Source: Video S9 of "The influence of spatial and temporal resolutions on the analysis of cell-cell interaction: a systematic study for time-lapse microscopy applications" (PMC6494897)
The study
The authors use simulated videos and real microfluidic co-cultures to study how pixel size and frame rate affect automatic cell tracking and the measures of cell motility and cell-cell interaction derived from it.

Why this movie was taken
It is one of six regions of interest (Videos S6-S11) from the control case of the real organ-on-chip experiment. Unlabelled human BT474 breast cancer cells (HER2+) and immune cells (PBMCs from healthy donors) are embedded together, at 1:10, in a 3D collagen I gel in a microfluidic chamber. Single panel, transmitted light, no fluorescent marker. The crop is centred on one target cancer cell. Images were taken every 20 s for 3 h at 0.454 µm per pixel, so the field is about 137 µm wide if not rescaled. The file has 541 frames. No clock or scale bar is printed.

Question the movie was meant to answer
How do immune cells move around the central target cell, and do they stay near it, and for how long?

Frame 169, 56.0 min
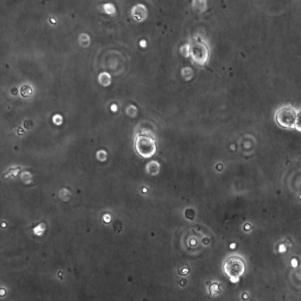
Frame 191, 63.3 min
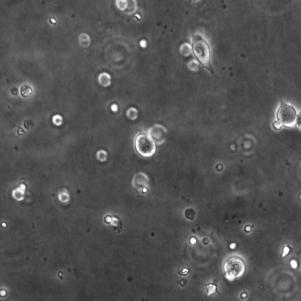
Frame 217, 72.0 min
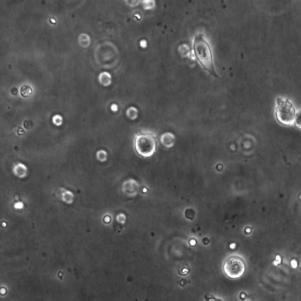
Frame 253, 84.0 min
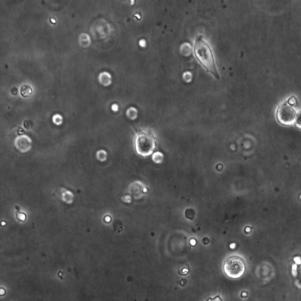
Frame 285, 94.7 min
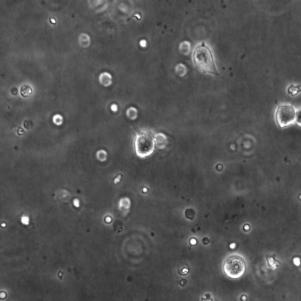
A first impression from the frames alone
A PBMC parked for over 40 min starts moving when another PBMC comes next to it. Seen: a round PBMC that emerged from the target's region stays almost fixed from about 56 to 98 min. The target's last partner climbs to that end and lies beside it by 102.7 min. By 104.7 min the parked cell has shifted several micrometres and blurred, so it has also changed depth, and by about 121-128 min it appears to have travelled to another resting PBMC. Inference: contact or near-contact may have released it from arrest, by mechanical pushing, matrix deformation or a signal between leukocytes. Chance timing is a real alternative with one case.

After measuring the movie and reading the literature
Parked immune cell moves as neighbour arrives
One immune cell that had sat still for about 44 minutes hopped about 2 µm and moved on just as another came near, but it is the only clear case among 12 restarts checked in six movies, and 7 of the 12 happened with nobody visibly close, so chance timing is the simplest account.

The test that would decide cause, many arrivals at motile resting cells in 3D against time-shuffled tracks, cannot be run on these six small single-plane movies. A small version was run and is inconclusive.

What is seen: in S9 a round immune cell (P) leaves the upper end of the central cancer cell and parks near a small bright fixed body from about 57 to 100.3 min, with scatter of only 0.14 µm. A second immune cell (B) climbs to the same end. With B 8.5 µm away centre to centre, P jumps about 1.8 µm in 20 s, largely away from B. It goes out of focus and at about 120 min joins another resting cell. Fixed neighbours do not jump and there is no splice. The observation is confirmed for this one cell.

What is untested is the cause. The rims were about 2.4 µm apart in projection when P jumped, and B came closest two minutes later; depth overlap or a thin protrusion could be missed. The fixed body wobbles by up to a pixel in the preceding minutes but does not match P's step.

I inspected 12 restarts of resting in-focus cells in the six control regions, overlaps removed. Only P, 1 of 12, follows a clear immune-cell arrival. Seven of 12 had little or no activity within 13.6 µm, so no visitor is needed. Four visits seen by eye, to three resting cells, released none, though two of those cells may be non-motile.

Some numbers go the other way. Automatically scored, 3 of 12 restarts had a recent arrival against 1.1 expected by shuffling, p = 0.050. Removing two ambiguous ones leaves 1 of 10 against 0.29, p = 0.28, but that was decided after looking. The uncurated screen gave 6 of 27 against 2.4, with cancer-cell sites among the hits. One restart I first called isolated had a moving cell 25-30 px away. So a modest effect is not excluded.

The simplest account, inferred, is stop-and-go migration with chance timing. The nearest paper I opened shows human NK cells in collagen alternating arrest and movement; human T cells also pause without contact. What is left as new is one coincidence. The passages of the source paper read, its Fig. 6 and the supplement text do not treat immune-immune restarts.

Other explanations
(a) Release by the neighbour through contact out of focus, a thin protrusion or a signal, about 20%: for, restart during B's approach, first step away from B, and the uncurated p = 0.050; against, visible rim gap about 2.4 µm, closest approach only afterwards, 0 releases in 4 visits seen by eye, 1 of 12 restarts. Untested: the signal. (b) Mechanical push or gel deformation by B, about 5%: for, the fixed bright body beside P shows up to 1 px (0.45 µm) shift at frames 288-293 and about +0.4 px by 301-302; against, its resting SD is 0.33 px, an earlier frame reaches -0.6, and it changes by under 0.2 px between frames 302 and 303 while P moves about 1.8 µm. (c) Tracking or focus artefact, about 3%: against, P is followed frame by frame without crossing and fixed cells stay fixed.

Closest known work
Nearest: PMC6650390 (opened at passages): human NK cells in collagen alternate arrest and movement, 40% of time in arrest, on average 106 min in a mode. Same: long arrests and restarts in 3D collagen. Differs: identified NK cells; restart not tied to a neighbour leukocyte in the passages read. Left as new: only the coincidence of one restart with one arrival. PMC5747518 (opened at passages): human T cells pause spontaneously, linked to Orai1 Ca2+ signals, without cell contact; differs: microchannels and lymph node. PMC3995717 (opened at passages): leukaemic lymphocytes show frequent transient homotypic contacts; no release of a parked cell in passages read. PMC8298713 (search abstract only): encounters of migrating cells can be chance. PMC4398973 (search abstract only): contact repulsion in Drosophila haemocytes, of moving cells.

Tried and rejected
Track-based restart list: many entries were rings, debris or cancer-cell edges, replaced by patch correlation plus galleries. One run gave no output and was rerun with smaller crops. Pooled excess 6 vs 2.4: not accepted, since hits include cancer-cell sites and ambiguous ones, but it is not evidence of no effect either. Arrivals (107) are likewise uncurated and include cancer-cell sites, so 6/107 is not a release rate. My earlier count of eight isolated restarts was too generous: one, S9 (183,87), had a cell at 25-30 px; at 30 px seven remain. Gel push from the fixed body: at noise level. The annulus measure does detect the visible case (P rises 9 to 96 px), but is 2D and blind above or below focus; the sample of 12 is too small to exclude a moderate effect.

